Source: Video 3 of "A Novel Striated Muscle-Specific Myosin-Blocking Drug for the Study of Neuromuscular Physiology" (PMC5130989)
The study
The authors stimulate the phrenic nerve of dissected mouse diaphragms at different rates and measure muscle action potentials, transmitter release, muscle shortening and calcium. They also test a small molecule, BHC, as a tool for such recordings in adult and embryonic muscle.

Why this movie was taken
It compares embryonic day 15.5 (E15.5) diaphragms of wild-type mice (top row, WT) and Vamp2 (synaptobrevin 2) mutants (bottom row, VAMPKO). The left side of the diaphragm is filmed during tonic phrenic nerve stimulation, stated as 30 s, at 1, 5, 10 and 20 Hz (columns, left to right). Shortening is measured by tracking the distance between two contrasted regions. The caption says fluorescence, but the methods use brightfield for shortening and the grey images look brightfield; no marker is named. BHC is not mentioned for this movie. The printed clock runs from 0.00 to 59.04 s, about 0.12 s per frame; stimulus onset is not stated. No scale bar.

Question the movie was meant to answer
How does the embryonic diaphragm move during nerve stimulation at each rate, and does this differ between genotypes?

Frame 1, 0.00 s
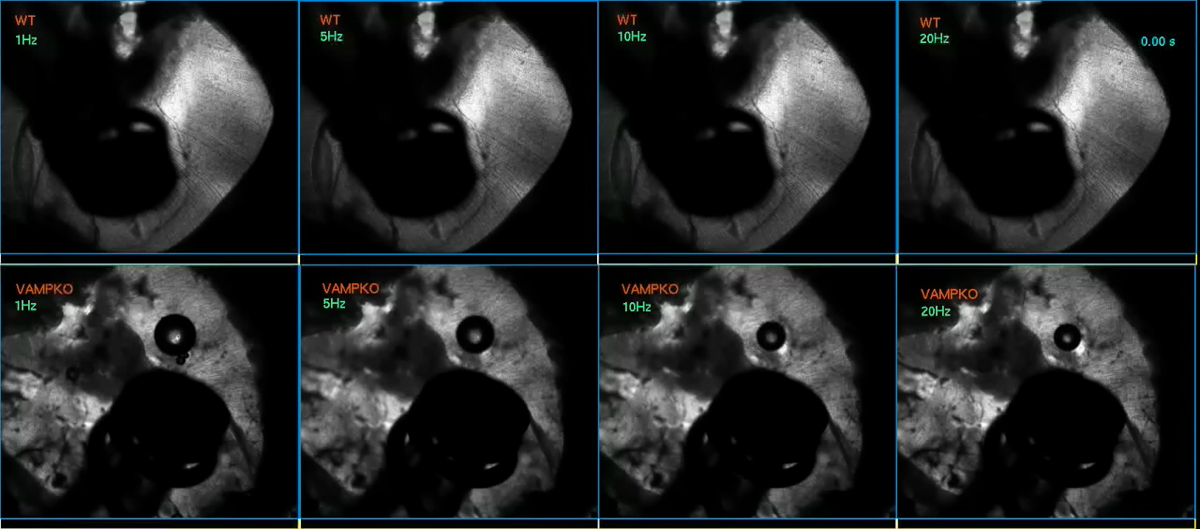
The left half of an E15.5 mouse diaphragm, the muscle that will drive breathing after birth, is filmed with its phrenic nerve supply. In the wild type, fine parallel striations show bundles of young muscle fibres running across the sheet toward its outer margin, so shortening should draw that margin and the inner border together.

Normally, an impulse in a phrenic motor axon lets calcium into its terminals. Synaptobrevin 2 on the vesicles pairs with syntaxin and SNAP-25 on the plasma membrane, and acetylcholine is released. The fibre then fires, releases its stored calcium and contracts. As the rate rises, twitches should start before the previous one has relaxed and fuse into a sustained contraction, probably at fairly low rates because embryonic muscle relaxes slowly.

Losing synaptobrevin 2 should weaken the nerve-to-muscle step while leaving the fibres able to contract. Some release may persist, because motor terminals also use the related VAMP1.

Both muscles are probably at rest, although one frame cannot prove it. Within each row, the sheet has nearly the same outline at all four rates, consistent with one preparation tested repeatedly from a similar starting length. The two genotypes are mounted differently, so each must be judged against its own baseline.

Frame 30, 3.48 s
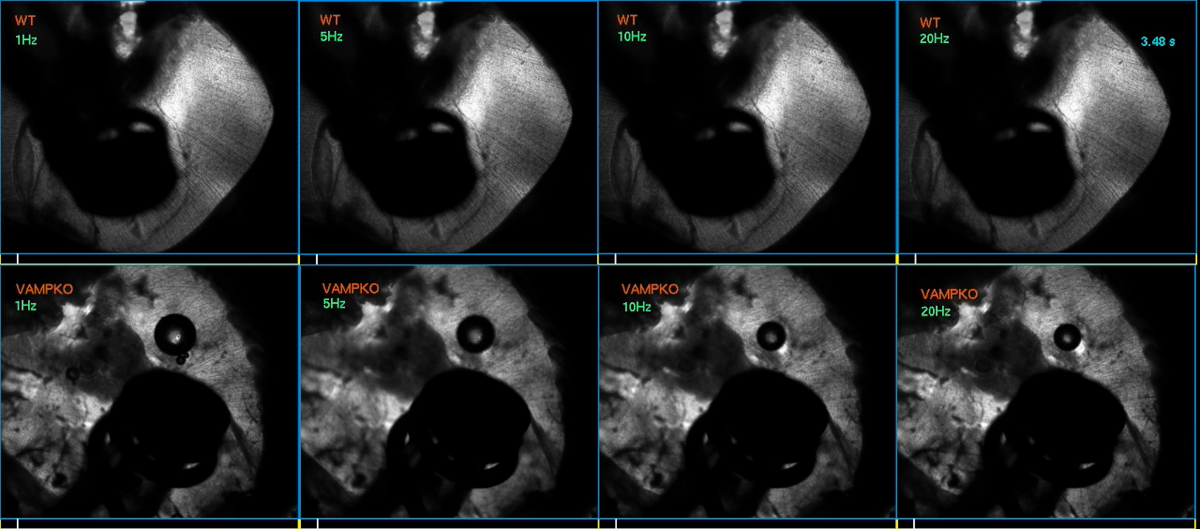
Both muscles stay at rest for these first 3.5 s, which supports the earlier guess. In the wild type, the outer margin, inner border and fibre striations hold their positions at all four rates. The mutant holds still too, except at 5 Hz, where from about 2.5 s the whole preparation shifts very slightly. Muscle and neighbouring tissue move together, so this looks like a nudge to the preparation rather than a contraction.

The nerve is probably not being stimulated yet. A wild-type muscle driven at 10 or 20 Hz should hold a visible shortening, and its absence is hard to explain by missed twitches. At 1 Hz, at least two stimuli would have fallen in this interval, yet no twitch appears.

The stillness also suggests little coordinated spontaneous contraction. Dissection has cut the phrenic axons off from the brainstem and spinal cord, which in the fetus start driving breathing-like output at about this age (from about E15 in mice, PMC4060005). Any spontaneous acetylcholine release that continues at the terminals produces no visible movement here. The mutant's state therefore says nothing yet about synaptobrevin 2, but this interval gives each muscle a steady resting length for measuring shortening.

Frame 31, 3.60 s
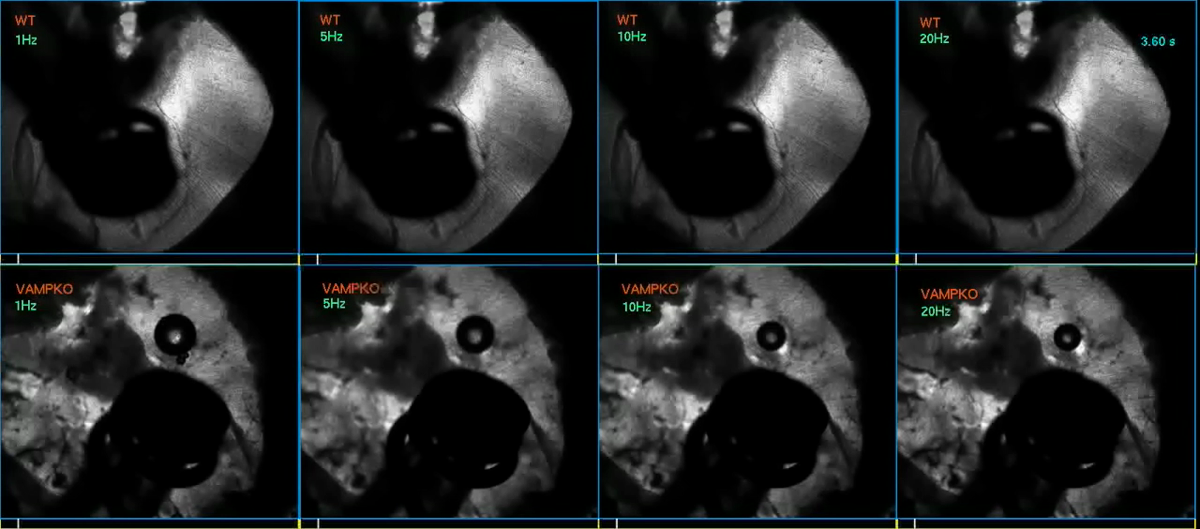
Both diaphragms remain at rest. Over these 0.12 s, the outer margin and the inner border keep their positions in wild type and mutant at all four rates, so no fibres have visibly shortened. The fibre striations look smoother, but this happens in every panel at once without any border moving, so it is image compression rather than a change in the muscle.

The short interval adds a little to the case that stimulation has not begun. If the nerve were being driven, at least one impulse at 10 Hz and two at 20 Hz would have reached the wild-type terminals in this time. An embryonic twitch probably outlasts the gap between frames, so an effective contraction should have left some displacement. At 1 Hz, most intervals this short would contain no impulse, so stillness there says little. The mutant's stillness still cannot be attributed to losing synaptobrevin 2.

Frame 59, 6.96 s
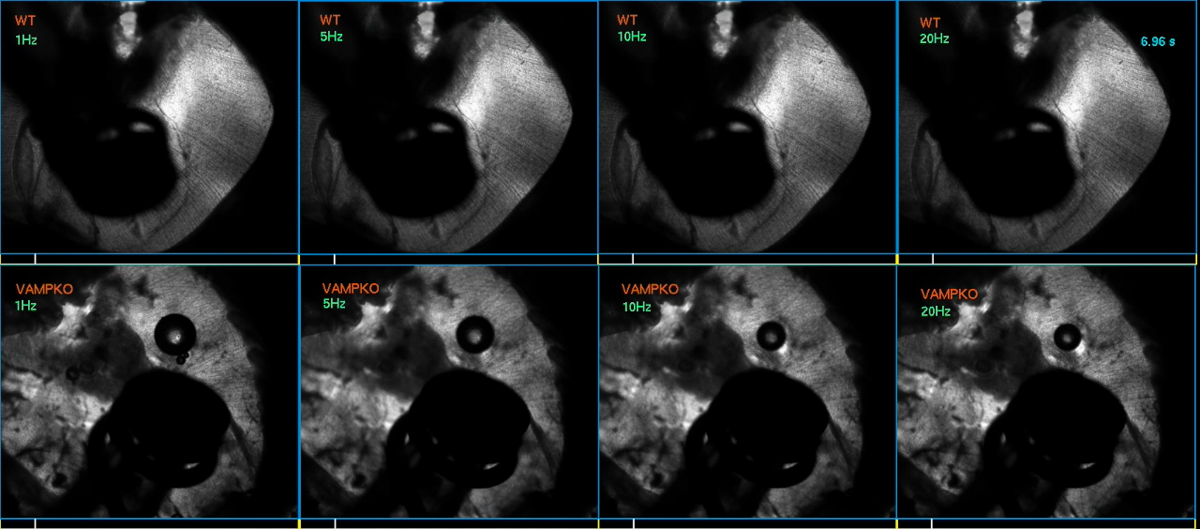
Both diaphragms are almost entirely at rest for another 3.4 s, but the wild type now shows a first sign of life. In its 20 Hz recording, a patch of fibres near the inner border twitches at about 6.4 s and relaxes within roughly half a second. The rest of the sheet does not join in, and no second twitch follows at the stimulus interval, so this is probably a spontaneous, local contraction. It could come from a burst of spontaneous acetylcholine release, stray firing in a few axon branches, or activity arising in the fibres themselves. It shows that at least some fibres can contract.

Elsewhere the outer margin, inner border and small dark marks hold their positions, and the crisp striations confirm that the earlier smoothing was compression.

The wild-type 1 Hz column gives better evidence that stimulation has not begun, because its muscle stays still through more than three full one-second cycles. Silent phrenic axons remain the simplest explanation. The slight shifts of the mutant's 5 Hz preparation continue, without a local contraction, and the mutant cannot be judged until the wild type responds to its nerve.

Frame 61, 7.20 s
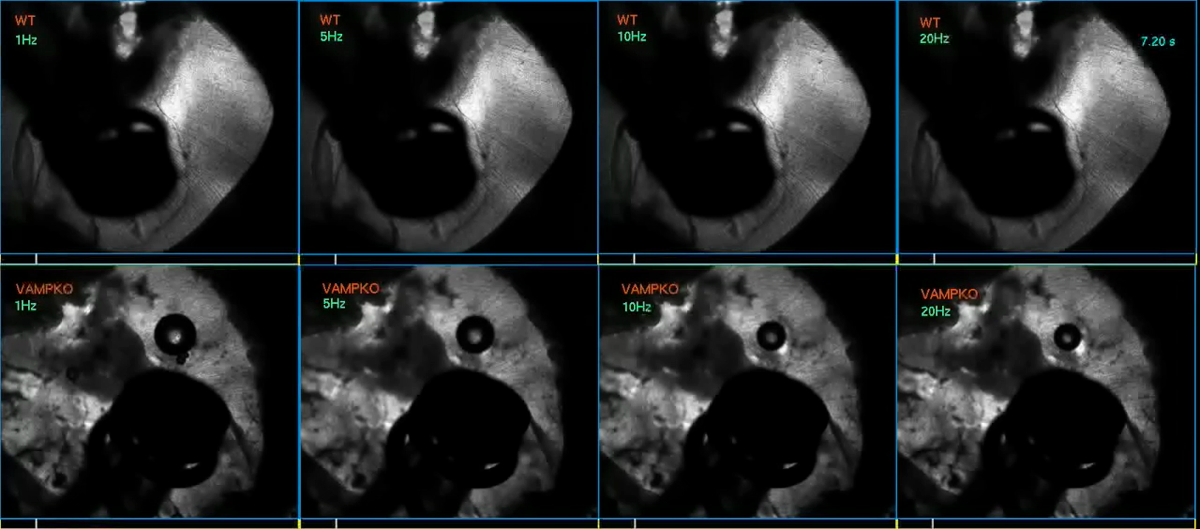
Both diaphragms stay at rest over these 0.24 s. In wild type and mutant, the outer margin and inner border keep their positions at all four rates, so no fibres have visibly shortened. The striations blur again in every panel with no border moving, which is compression and not a loss of fibre order.

If the phrenic nerve were being driven, this interval would hold at least one impulse at 5 Hz, two at 10 Hz and four at 20 Hz. Wild-type fibres that were responding should already be partly shortened, so silent axons remain the likeliest reason for the stillness. At 1 Hz, an interval this short would usually contain no impulse and tells us little. The resting length is still steady in both genotypes, and the effect of losing synaptobrevin 2 remains untested.

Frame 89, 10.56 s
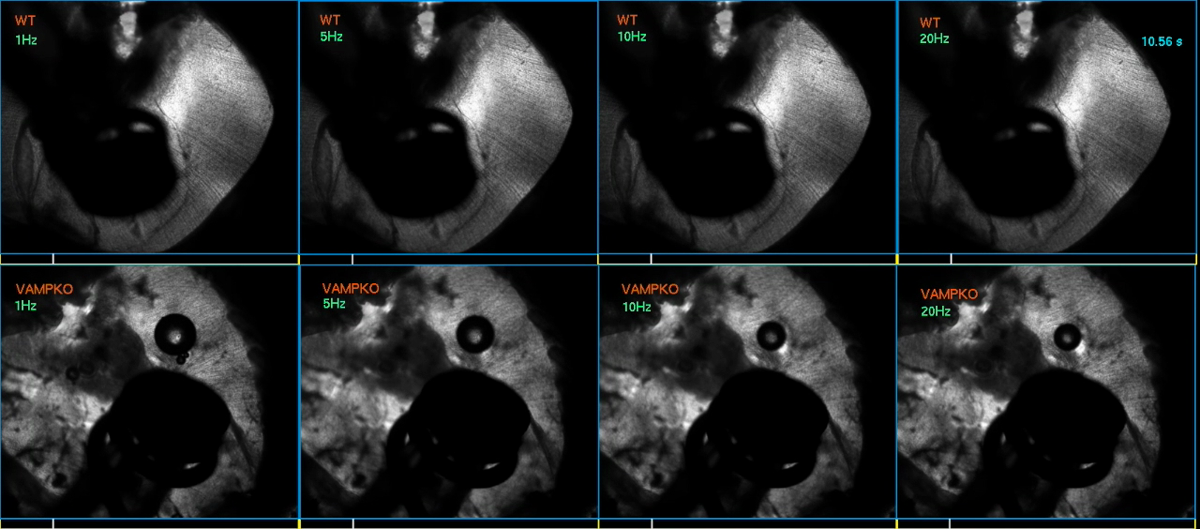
The wild-type muscle makes small local contractions while its nerve is still probably silent. In the 1 Hz recording, fibres near one end of the sheet tighten at about 7.7 s and relax over about a second. At about 9.4 s fibres near the inner border and toward the other end do the same. A fainter twitch near the inner border appears in the 10 Hz recording at about 8.3 s. These events are patchy, irregular and much smaller than the whole sheet, so they are probably spontaneous rather than driven by a phrenic volley. Spontaneous transmitter release, firing in a few axon branches or fibre-generated activity could each cause them.

Between these events both diaphragms return to the same resting position at every rate. The fibres are therefore not slowly tightening, as they might if damage from dissection were letting calcium leak into the cytoplasm, nor is the sheet visibly slackening on its mount. A later shortening of the whole sheet could then be attributed to the nerve with more confidence. The mutant shows no comparable local contraction, but such rare events say little about its ability to transmit.

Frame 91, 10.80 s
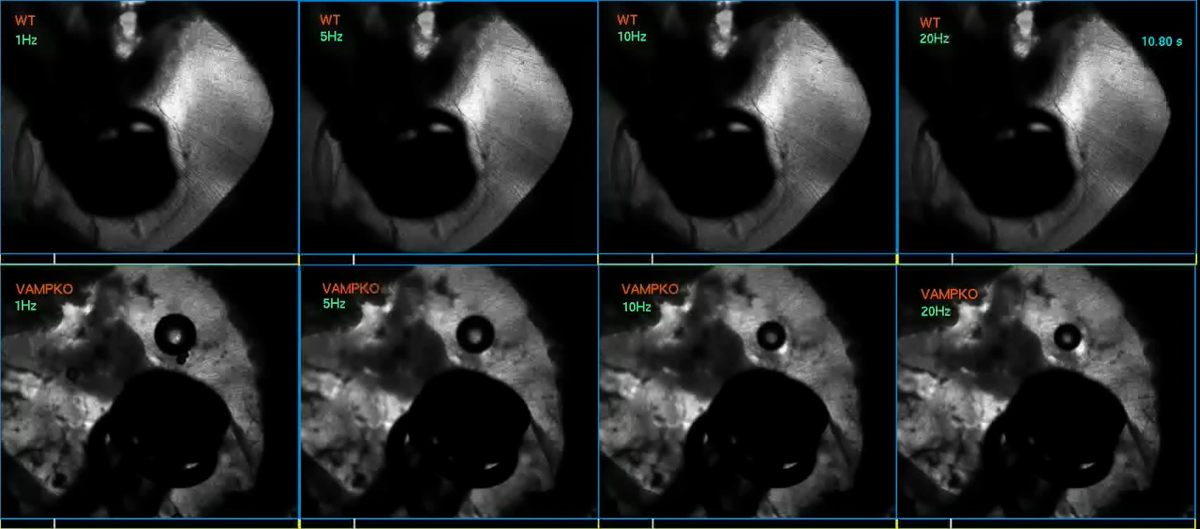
Both diaphragms remain at rest over these 0.24 s. In wild type and mutant, the outer margin and inner border stay in place at all four rates, so no fibres have visibly shortened, and the smoother striations are compression again. The wild-type 20 Hz muscle is the most telling, because about five impulses would fit in this interval and responding fibres should already be pulling the margin inward. Silent phrenic axons are still the likeliest reason, and the mutant's transmission is still untested.

The mutant columns probably show one muscle tested in order of rising rate, since a trapped bubble on it is smaller at each higher rate, as if dissolving between runs. If so, its terminals and fibres reach 20 Hz after earlier bouts, and vesicle depletion or fatigue could lower later responses independently of genotype. The matching resting outlines argue against a large contracture left over from those bouts.

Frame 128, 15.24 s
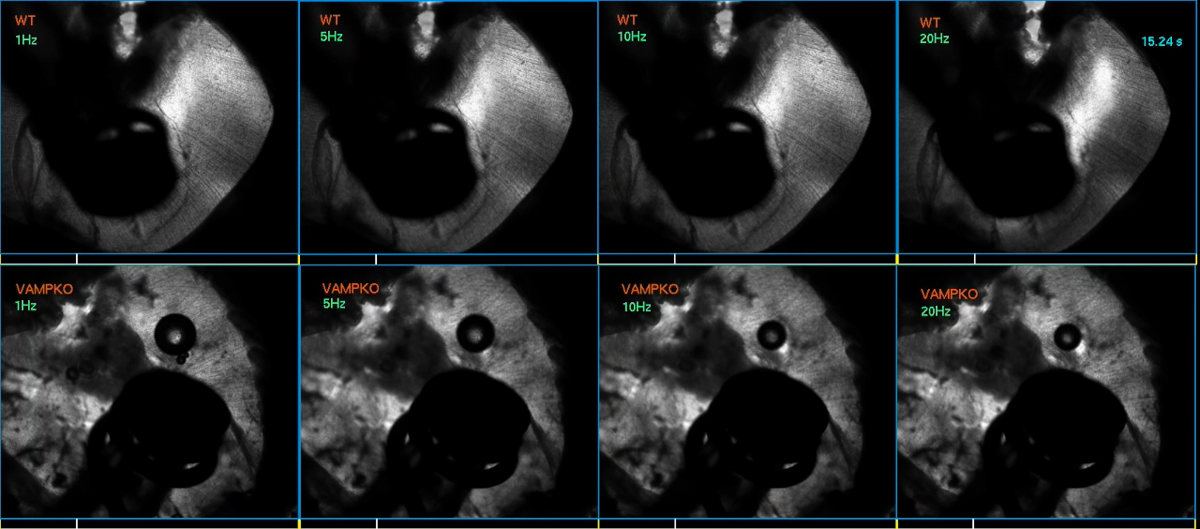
The wild-type muscle at 20 Hz has begun to contract, the first whole-sheet response in this movie. It is still at rest at 14.88 s and moving by 15.00 s. By 15.24 s the tissue on its inner side has been drawn toward the outer margin, and the bright zone of the sheet has shifted the same way and intensified, probably because shortening fibres thicken or tilt the sheet. The outer margin barely moves, so it is probably anchored at the ribs; this corrects my expectation that the margin would be pulled inward. The abrupt onset fits phrenic impulses releasing acetylcholine and triggering calcium release in many fibres together.

The mutant also responds, weakly. At 10 Hz from 15.00 s and at 5 Hz from 15.12 s, a strip of its sheet between the inner border and outer margin darkens and shortens, pulling the inner border and the bubble resting on it slightly toward the margin. The neighbouring part of the sheet stays still. This looks like local fibre contraction, so the mutant's nerve is probably being driven and its fibres can contract.

The wild type at 1, 5 and 10 Hz and the mutant at 1 and 20 Hz have not moved yet, probably because separate recordings start at slightly different times.

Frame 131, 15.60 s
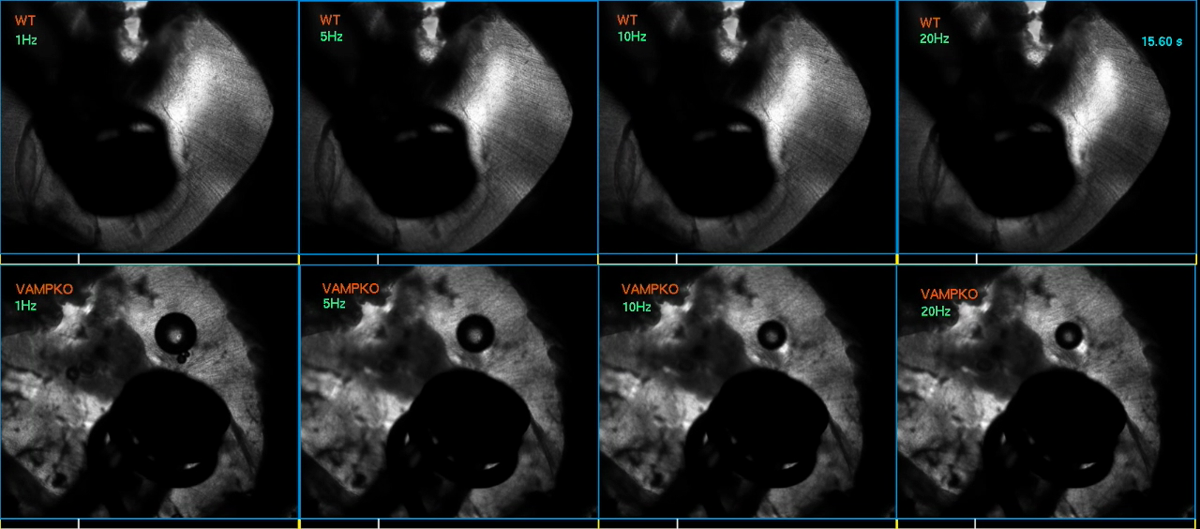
Both genotypes now respond at all four rates. In the wild type, the 5 and 10 Hz muscles start at 15.36 s and the 1 Hz muscle at 15.48 s, each drawing its inner tissue toward the outer margin. The stagger probably reflects slightly different starts of separate recordings, since the first impulse should act equally early at any rate. At 1 Hz, one volley has probably fired many fibres together, so transmission at E15.5 does not need repeated impulses to build up. At 20 Hz, shortening persists in every frame for 0.36 s, spanning about seven impulses, which fits fusing twitches.

The mutant at 1 and 20 Hz starts at 15.36 s, joining the 5 and 10 Hz recordings. The same limited strip of sheet contracts each time. At 1 Hz it gives a single twitch that peaks at 15.48 s and has largely relaxed by 15.60 s, apparently about half as large as the wild-type one, although the two are tracked on different landmarks. Without synaptobrevin 2, the first impulse therefore still excites some fibres. Release supported by VAMP1 is a likely source; fewer or weaker junctions reaching threshold would explain why only part of the sheet moves.

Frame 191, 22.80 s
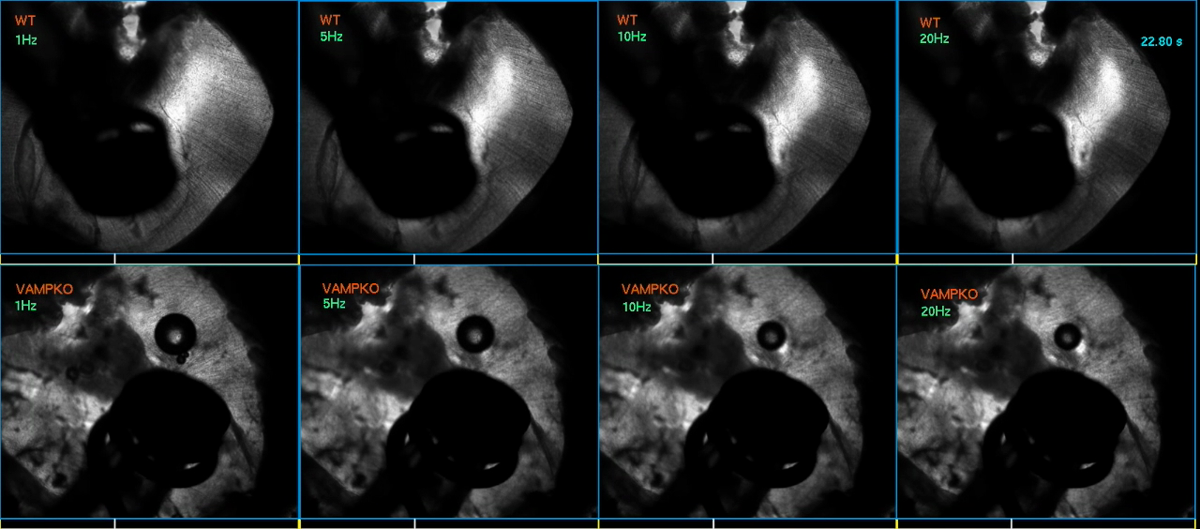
The wild-type diaphragm holds its response while the mutant's fades. At 10 and 20 Hz the wild-type inner tissue stays smoothly drawn toward the anchored margin, 20 Hz almost at once and 10 Hz climbing over several seconds to nearly the same level. At 5 Hz the shortening grows to about two thirds of that and carries a small ripple, so its twitches sum without fully fusing. At 1 Hz the muscle twitches about once a second, and between twitches it relaxes only part of the way to its resting length. The absence of sag over about 140 impulses at 20 Hz suggests that vesicle supply and contraction are keeping up.

The mutant's small contraction runs down. At 20 Hz the strip stays shortened, by roughly a sixth of the wild-type movement, until about 17.6 s and is mostly relaxed soon after 19 s. At 10 and 5 Hz the pull flickers and has largely gone by about 20 s. At 1 Hz clear twitches recur at about 17.5 and 20.5 s and a weak one at 18.5 s, with missed beats between.

Patchy all-or-little responses and rapid decline are what failing transmission would look like: terminals that release too little, or exhaust a small supply of usable vesicles, so fewer fibres reach threshold. Axon conduction failure could look similar.

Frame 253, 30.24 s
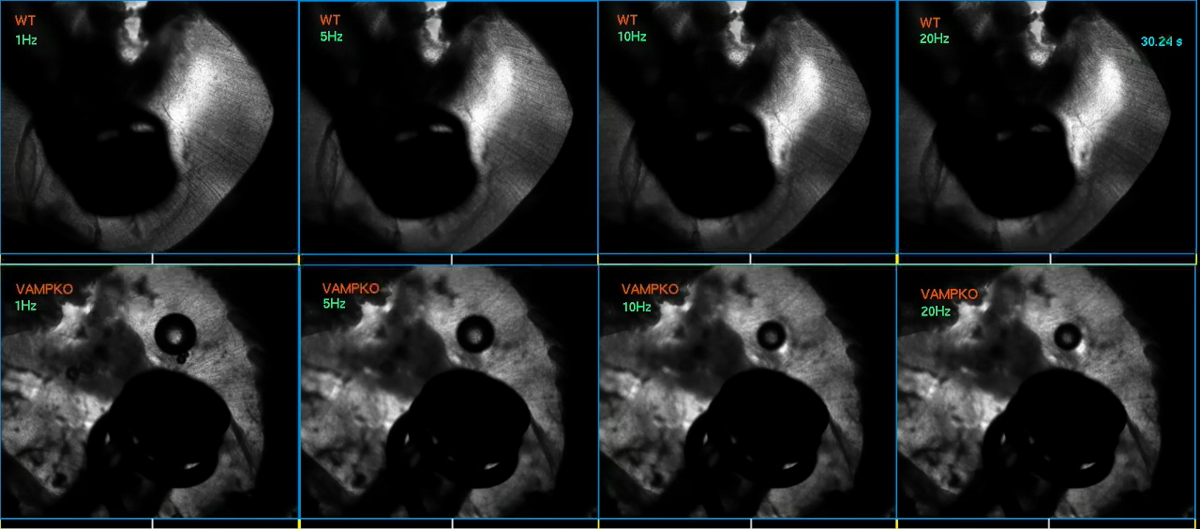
The wild-type muscle follows its nerve faithfully at every rate. At 1 Hz it gives a twitch about every 0.92 s by the printed clock without missing one, rising within about two frames and relaxing until the next. So its near-resting position at 22.80 s was relaxation between twitches, not failure. Relaxation stops at about half the twitch height, probably because calcium removal or elastic recoil is slow. At 5 Hz a ripple rides on a maintained shortening, and at 10 and 20 Hz the shortening is smooth, although each frame may blur such fast ripples. There is no clear sag about 15 s after onset, roughly 300 impulses at 20 Hz, so the terminals are probably recycling vesicles fast enough.

The mutant is quiet for most of this interval, with brief lapses into contraction. The same strip of sheet twitches at about 24.8 and 26.6 s in the 1 Hz recording and at about 23.6 and 25.5 s in the 20 Hz recording. The 1 Hz twitches fall on the roughly one-second grid set by its first responses, so they are probably nerve-evoked successes among many failures. At 20 Hz, successes this rare mean that even several hundred impulses do not build release up to a sustained response.

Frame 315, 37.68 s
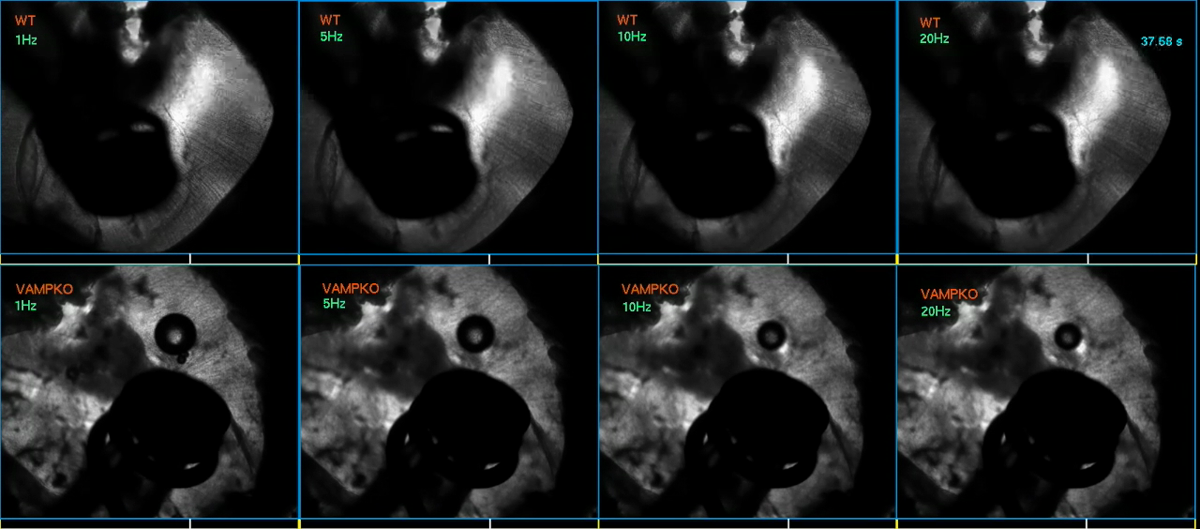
The wild-type muscle at 20 Hz is starting to tire about 22 s after onset. Its shortening wavers from about 29 s, then eases back from about 36 s to roughly 85 to 90% of its plateau by 37.68 s. The wavering suggests that groups of fibres drop out and rejoin. This could reflect terminals releasing too few vesicles, axons failing to conduct, or fibres releasing less calcium, which movement alone cannot separate. At 10 Hz the shortening stays near its maximum. At 5 Hz it is well maintained with its ripple, and at 1 Hz every twitch still appears at nearly full size, so the decline depends on impulse load.

The mutant briefly regains transmission. At 20 Hz its strip of sheet twitches at about 32.2 s, then stays contracted from 34.4 to 36.4 s and again briefly near 37.2 s. At 10 Hz it contracts at about 36.7 and 37.3 s, at 5 Hz at 37.4 s, and at 1 Hz at 33.9 s. The long silences before these events were therefore not permanent failure: the fibres could still contract and the nerve was still connected. Perhaps vesicles slowly refill, or raised terminal calcium lifts a weak release back over threshold, but why recovery comes in bouts is unknown.

